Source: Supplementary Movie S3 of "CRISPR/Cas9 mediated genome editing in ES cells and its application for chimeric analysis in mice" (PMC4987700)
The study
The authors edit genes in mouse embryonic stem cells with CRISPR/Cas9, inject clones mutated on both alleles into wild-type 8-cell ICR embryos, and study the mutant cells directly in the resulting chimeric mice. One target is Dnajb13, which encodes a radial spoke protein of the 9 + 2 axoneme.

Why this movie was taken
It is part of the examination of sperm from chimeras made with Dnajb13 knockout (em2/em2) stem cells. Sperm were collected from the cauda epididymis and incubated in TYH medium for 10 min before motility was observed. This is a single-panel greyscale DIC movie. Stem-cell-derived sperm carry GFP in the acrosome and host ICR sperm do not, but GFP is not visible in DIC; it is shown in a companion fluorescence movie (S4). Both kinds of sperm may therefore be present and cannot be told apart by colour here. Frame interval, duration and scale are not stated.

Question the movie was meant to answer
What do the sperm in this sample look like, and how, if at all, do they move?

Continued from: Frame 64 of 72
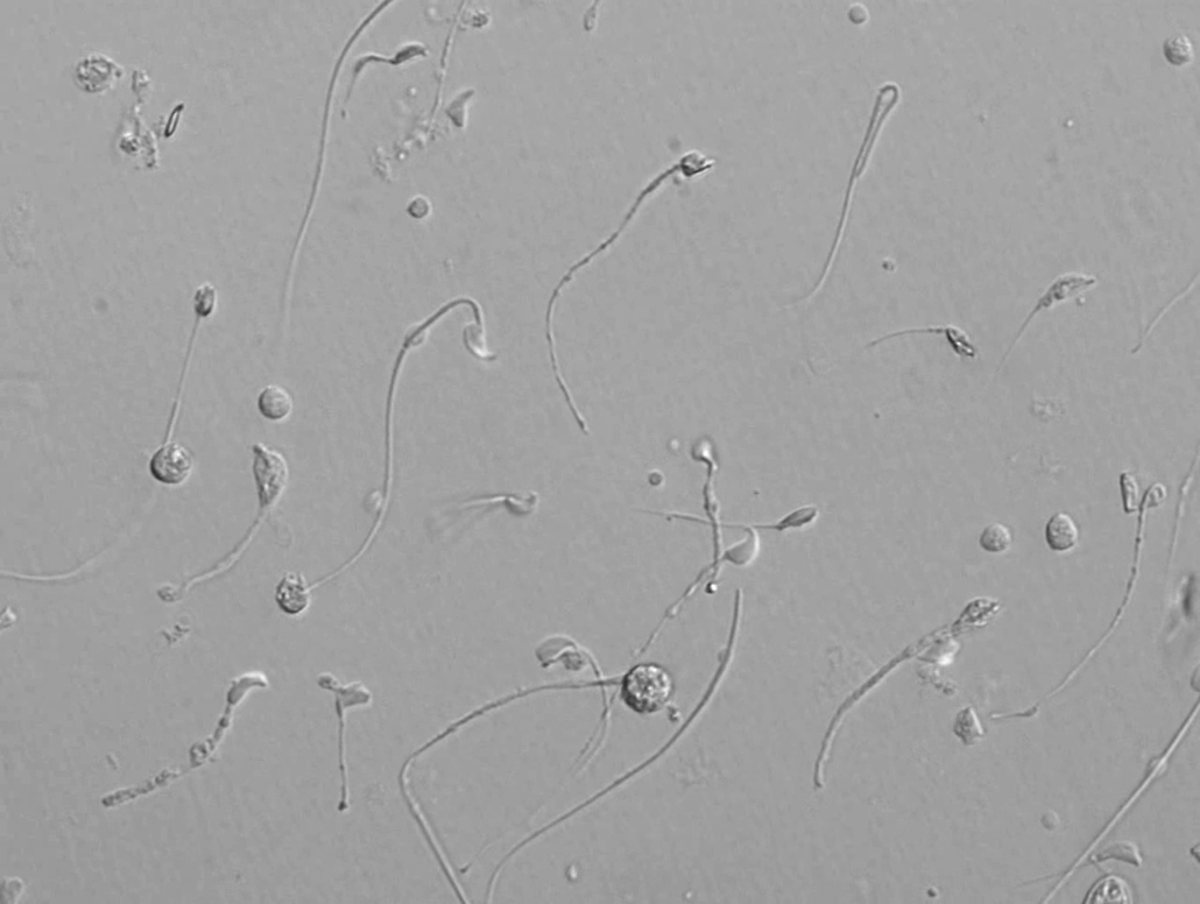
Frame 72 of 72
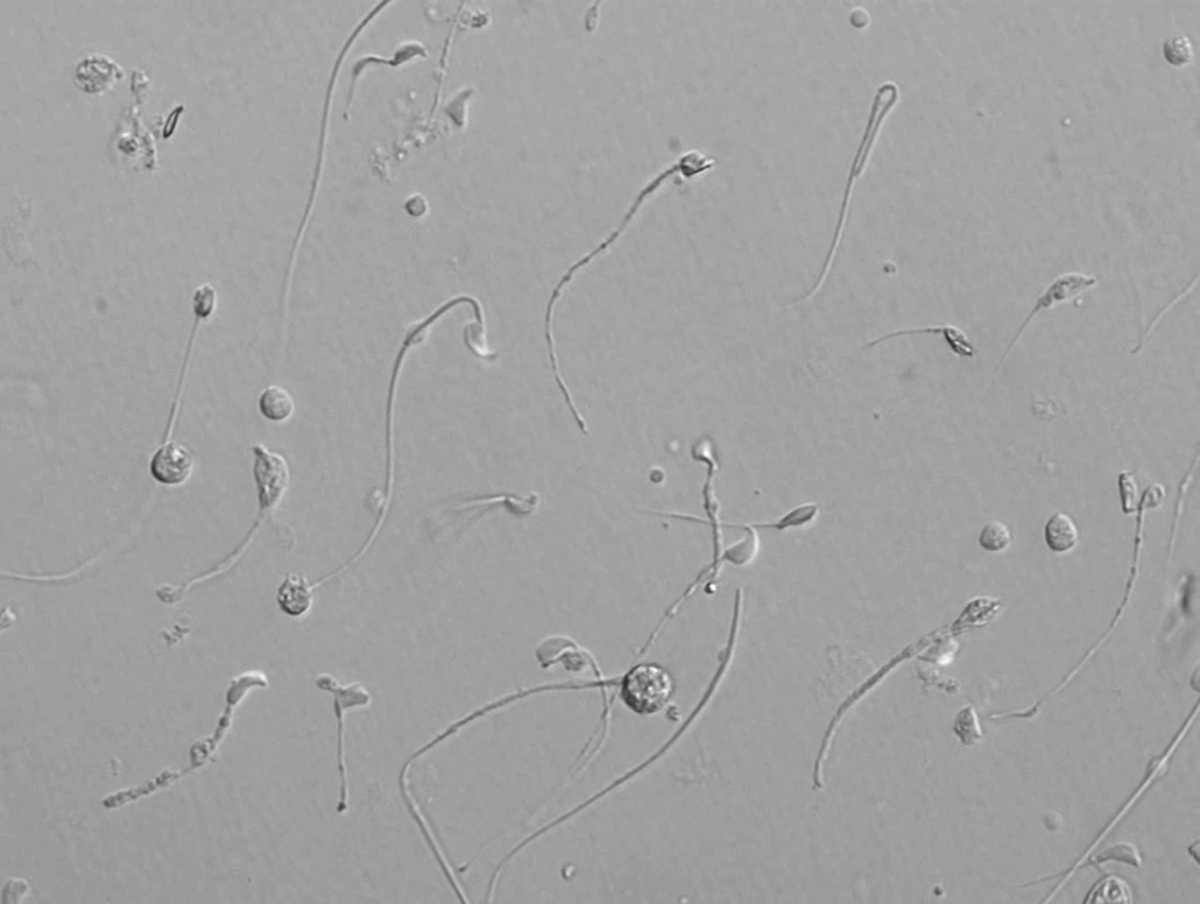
The sperm end the movie as they began, with no propulsive beat and no forward progress. The hooked-head sperm keeps its neck bend and the hairpin tail stays folded, while most loose round bodies shift only slightly, as passive particles would. The short-tailed cell has now settled, with its head still and the faint strands in the same order, drawn a little closer together than at the start. That one-way closing, without any stroke, leaves a frayed tail as the likeliest reading.

I should qualify my count of short tails: the GFP-labelled crescent-headed sperm in the lower cluster seems to continue as a faint strand beyond its visible end, so some tails may leave the focal plane.

Together, the beaded tails and the stillness suggest failure in both building and driving the flagellum. For the three sperm whose acrosomal GFP identifies them as mutant, that fits loss of a spoke protein; the labelled hooked-head sperm shows that a long tail can still form and yet not beat. Unlabelled cells cannot be assigned, and paralysis cannot be separated from death.

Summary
A mouse sperm swims when dynein arms slide the doublets of its 9 + 2 axoneme and radial spokes, which include DNAJB13, help turn that sliding into an ordered wave. From frame 1, many cells in this sample lack the normal plan: tails are short, beaded or lumpy, heads are misshapen, and round bodies probably represent retained cytoplasm or shed germ cells. The companion GFP movie (S4) shows the same field, and its bright acrosomes mark three sperm with traceable tails as stem-cell-derived, so Dnajb13 mutant: two with beaded tails and one hooked-head sperm with a long, sharply bent tail. The beading points to faulty spermiogenesis as well as faulty beating.

From frame 1 to frame 72 (real time not stated), no long flagellum starts or passes on a bend and no sperm advances. The hooked-head sperm keeps its neck bend and the hairpin tail stays folded. Loose bodies drift, and some tethered cells sway by small amounts, most clearly around frames 37–46, which is probably passive movement. One short-tailed cell has a faint fan behind its head. It drifts by about a quarter of a sperm-head length in all, carrying several separate strands that keep their order and slowly close from about 43° to 36°, without reversing. That fits a frayed tail better than a beating one.

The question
Largely answered. The authors caption S3 and S4 as short-tailed Dnajb13 knockout sperm. Two GFP-marked sperm have beaded tails sharply visible for only three to four head lengths, although one may continue out of focus; the third has a tail of at least eight head lengths with a sharp bend. Frame 1 shows this best. None swims or beats: frames 1, 19, 37, 55 and 72 show the same long-tail shapes and nearly the same positions. Sperm without GFP are also still and often abnormal, but absence of GFP does not prove host origin, since a mutant sperm can lose its acrosome. The movie does not show whether still cells are paralysed or dead, or how wild-type sperm behave under these conditions. Viability staining and a control sample would be needed.

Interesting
A GFP-marked mutant sperm built a long flagellum and still did not beat, while two others have beaded, apparently stunted tails. Losing one spoke protein may therefore hinder assembly to a variable degree and block beating even when assembly goes far. One long-tailed cell is thin evidence, and it may be dead. ATP reactivation of demembranated, GFP-sorted sperm would test control of the motor; electron microscopy would show whether spokes and central pair are missing.

One tail stays folded in a hairpin throughout. It could reflect osmotic swelling, since failed volume control angulates or coils tails in other mutants (PMC6066314), or a weak annulus. DNAJB13 gathers at the annulus in developing sperm and binds SEPT4, and Sept4-null sperm fold back at the midpiece–principal piece junction (PMC2670831). The fold is clear; its cause is a guess, and its genotype is unknown because no head is visible. Demembranation should release a swelling-driven fold, and SEPT4 staining would test the annulus.

The fan behind the short-tailed cell is probably splayed fibres, with moderate confidence; a beat much faster than each exposure is not strictly excluded. The cell lacks bright acrosomal GFP, so it may not be mutant. High-speed imaging would exclude hidden beating, and electron microscopy would show fraying.

Round granular bodies sit on several flagella, and some long tails show no clear head. Together these could mean incomplete cytoplasm removal and a fragile head–tail junction, though breakage during collection or hidden focal planes could explain the missing heads. I am moderately confident about retained cytoplasm and unsure about fragility. Staining for DNA and axonemal tubulin, with testis and epididymis histology, would show what the bodies are and where heads are lost.

